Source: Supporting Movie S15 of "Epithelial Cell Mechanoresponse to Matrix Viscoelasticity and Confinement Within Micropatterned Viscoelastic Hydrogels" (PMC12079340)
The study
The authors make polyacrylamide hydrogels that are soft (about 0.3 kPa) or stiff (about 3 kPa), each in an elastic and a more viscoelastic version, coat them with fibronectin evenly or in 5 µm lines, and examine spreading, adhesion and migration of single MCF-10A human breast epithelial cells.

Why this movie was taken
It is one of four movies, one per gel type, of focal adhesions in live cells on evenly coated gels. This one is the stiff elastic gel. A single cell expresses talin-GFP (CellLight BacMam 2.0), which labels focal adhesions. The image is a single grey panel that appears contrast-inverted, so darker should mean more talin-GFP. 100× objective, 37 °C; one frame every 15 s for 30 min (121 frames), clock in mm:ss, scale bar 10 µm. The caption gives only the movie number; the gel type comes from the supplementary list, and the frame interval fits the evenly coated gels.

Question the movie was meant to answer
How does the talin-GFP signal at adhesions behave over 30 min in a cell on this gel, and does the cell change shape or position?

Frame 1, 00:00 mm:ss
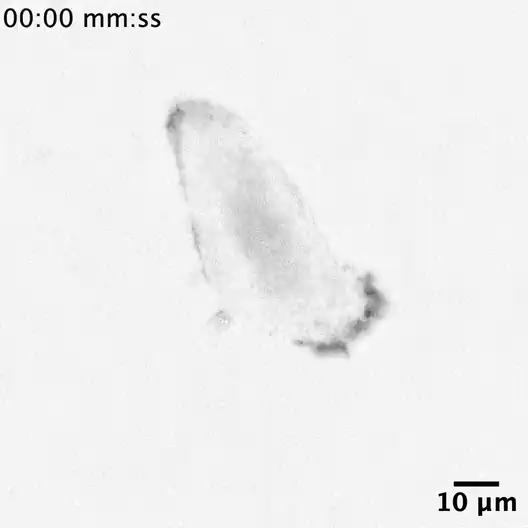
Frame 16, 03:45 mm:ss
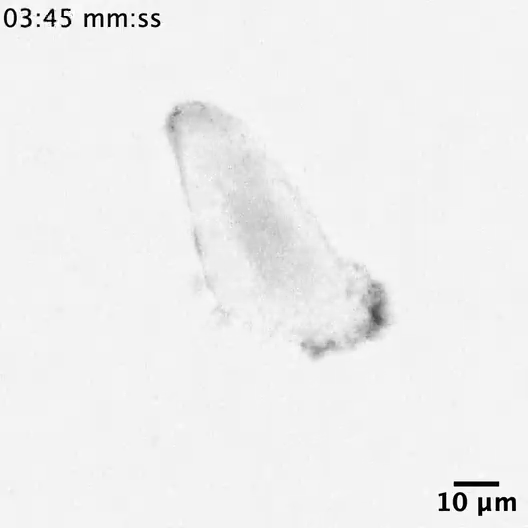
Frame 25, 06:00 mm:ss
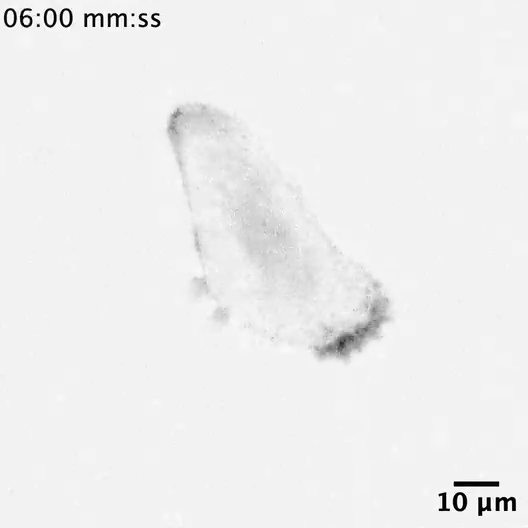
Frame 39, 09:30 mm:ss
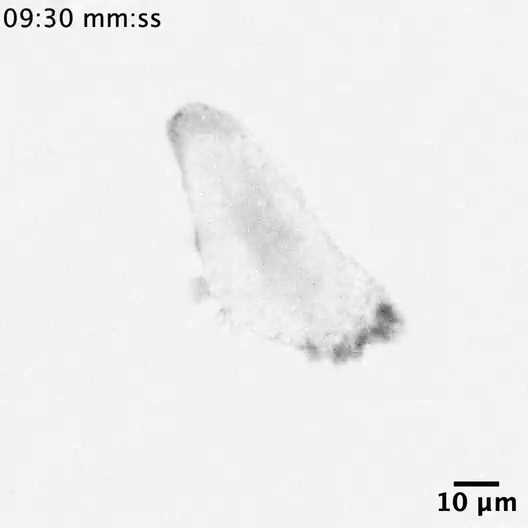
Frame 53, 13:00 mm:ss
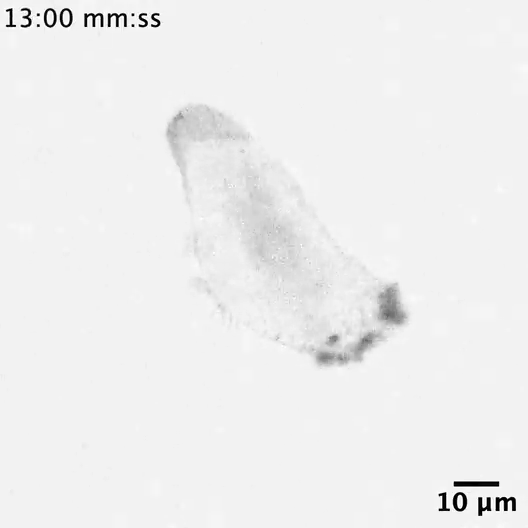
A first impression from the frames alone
Talin-GFP is densest where the margin is least stable, while likely adhesions are weak and sit behind or beside it. Seen: the strongest patches move, split or merge within about 30 to 90 s, while the longer-lasting signals are a tiny flank spot, a flank-edge streak and long-side streaks, all dimmer. Inference: much of the crescent is ruffling membrane. Either talin enters ruffles with actin or activated integrin, or thick folded membrane collects more diffuse probe. This matters because intensity-based adhesion measurements on these gels could count ruffles as adhesions.

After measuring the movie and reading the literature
Brightest talin sits in a restless front edge
In the one breast cell filmed on this gel, the brightest talin signal forms a restless rim at the advancing end whose patches tend to slide backwards and are replaced within minutes, while the dimmer rear tip stays much steadier; whether the rim is folded membrane or short-lived anchor points cannot be seen with this single label.

What is missing comes first: this movie has one label, one cell and no actin, membrane, paxillin or depth information, so it cannot settle whether its bright rim is ruffling membrane or short-lived adhesions. What follows separates what is seen from what is inferred.

Seen. Of pixels above 60 grey levels, 92% lie in the broad-end crescent and 0.02% on the flank. The crescent's pattern also changes fastest: correlation 0.59 after 1 min and 0.33 after 4 min, against 0.92 and 0.79 for the dimmer rear tip. The first reader's observation therefore holds for crescent against tip. It is weaker for the flank (0.81, 0.51), whose pixel run lengths do not differ from the crescent's, and fails as a rule for the whole margin, where brightness does not track edge motion (rho 0.02).

Crescent texture tends to move inward at 24-26 nm/s in 10 of 10 profiles at one frame and 9 of 10 at two, all through one crescent, while the end as a whole advances. An earlier run had one profile moving outward, and shifting improves the match only modestly: patches are replaced as well as carried.

Inferred. I favour a ruffling lamellipodium with talin carried rearward (about 0.65). The speed is close to the paper's actin flow on this gel, about 30 nm/s but widely spread. Nascent adhesions as the main source remain possible (about 0.25). Rim brightness peaking about 15 s after extension is not evidence either way, since the Soft V cell does the same without rearward flow. Enrichment against thickness is undecided: the crescent peak is about twelve times the body median, but display offset is unknown.

Other movies, 1 of 4 partly alike. The Soft V cell has a restless front rim, but it moves forward with the edge and is no brighter than the cell body. The confined Stiff E cell shows the reverse, with the brightest streaks the steadiest (0.90 after 10 min); the probe can thus mark stable adhesions. The Stiff V rim is faint and stable.

The paper calls these 'highly dynamic adhesions', and I found no talin measurements. Its adhesion counts use fixed vinculin (Figure 2), so the reader's warning applies to reading this movie, not directly to those counts. Figure 4 and the supplementary figure images were not opened.

The nearest work shows single talin molecules flowing with lamellipodial actin (PMC10733299). This is one cell's instance of a known behaviour, useful as a caution when reading talin brightness as adhesion.

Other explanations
1. Fast-turning nascent adhesions under the lamellipodium (the paper's 'highly dynamic adhesions'). For: talin probe, advancing edge, about 1 min dwell, modest shift gain (appearance and disappearance matter more than translation). Against: blobs several µm wide tend to move inward, while S19's streaks stay put. About 0.25 as main source; a contribution is likely.
2. Passive thickness or folding without talin enrichment (a sub-case of the ruffle reading, about 0.35 within it). For: no volume marker. Against: crescent p99 about 12 times body median, with unknown display offset so not quantitative; dense area and mean do not trade off (frame-to-frame rho -0.09, p=0.33; whole series rho 0.16, p=0.08), a weak test because the area is thresholded.
3. Adhesions dragged inward on a compliant gel: patches are replaced and tip and flank barely move. Below 0.05.
4. Focus drift, bleaching or compression: tip stable in the same frames. Below 0.05 for the crescent; could affect dim flank features.

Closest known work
Nearest: PMC10733299 (opened): single talin molecules in lamellipodia of XTC cells flow (35.9%) or are stationary (50%); flowing ones move at actin retrograde flow speed without being linked to the substrate. Same: talin moving rearward in the lamellipodium. Differs: molecules on laminin/poly-lysine glass, and talin is most accumulated in adhesions. Left as new: only that in one MCF-10A cell on a soft gel the bulk talin maximum sits in such a front.
PMC4589889 (opened): talin with RIAM/lamellipodin and integrin at protrusion tips, but most talin cytoplasmic or in focal adhesions.
PMC2535565 (opened): ruffling accompanies new adhesions; paxillin, not talin.
PMC8266394 (opened): MCF10A lamellipodial ruffling and Cas/BCAR3; no talin imaging in passages read.
PMC2934852 (opened): FAK moves to ruffles after pervanadate; other protein.
PMC7279600 (opened): BacMam talin-GFP in SKBR3 cells marks peripheral adhesion spots, HER2 in ruffles; no talin ruffle in passages read.

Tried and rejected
Whole-margin correlation of brightness with edge motion: no relation in S15 (rho 0.02); weak positive in S14 (rho 0.29), negative in S16 (-0.52), none in S13 (-0.06). Pixel run lengths: do not separate flank from crescent. Area against mean as a thickness test: no trade-off, weak test. Ruffle period: autocorrelation peaks scattered from 165 to 435 s, so none claimed. Edge-timing as ruffle evidence: dropped as non-specific. Rearward flow in S14: not found in the lab frame. The first edge-timing script crashed and was fixed.

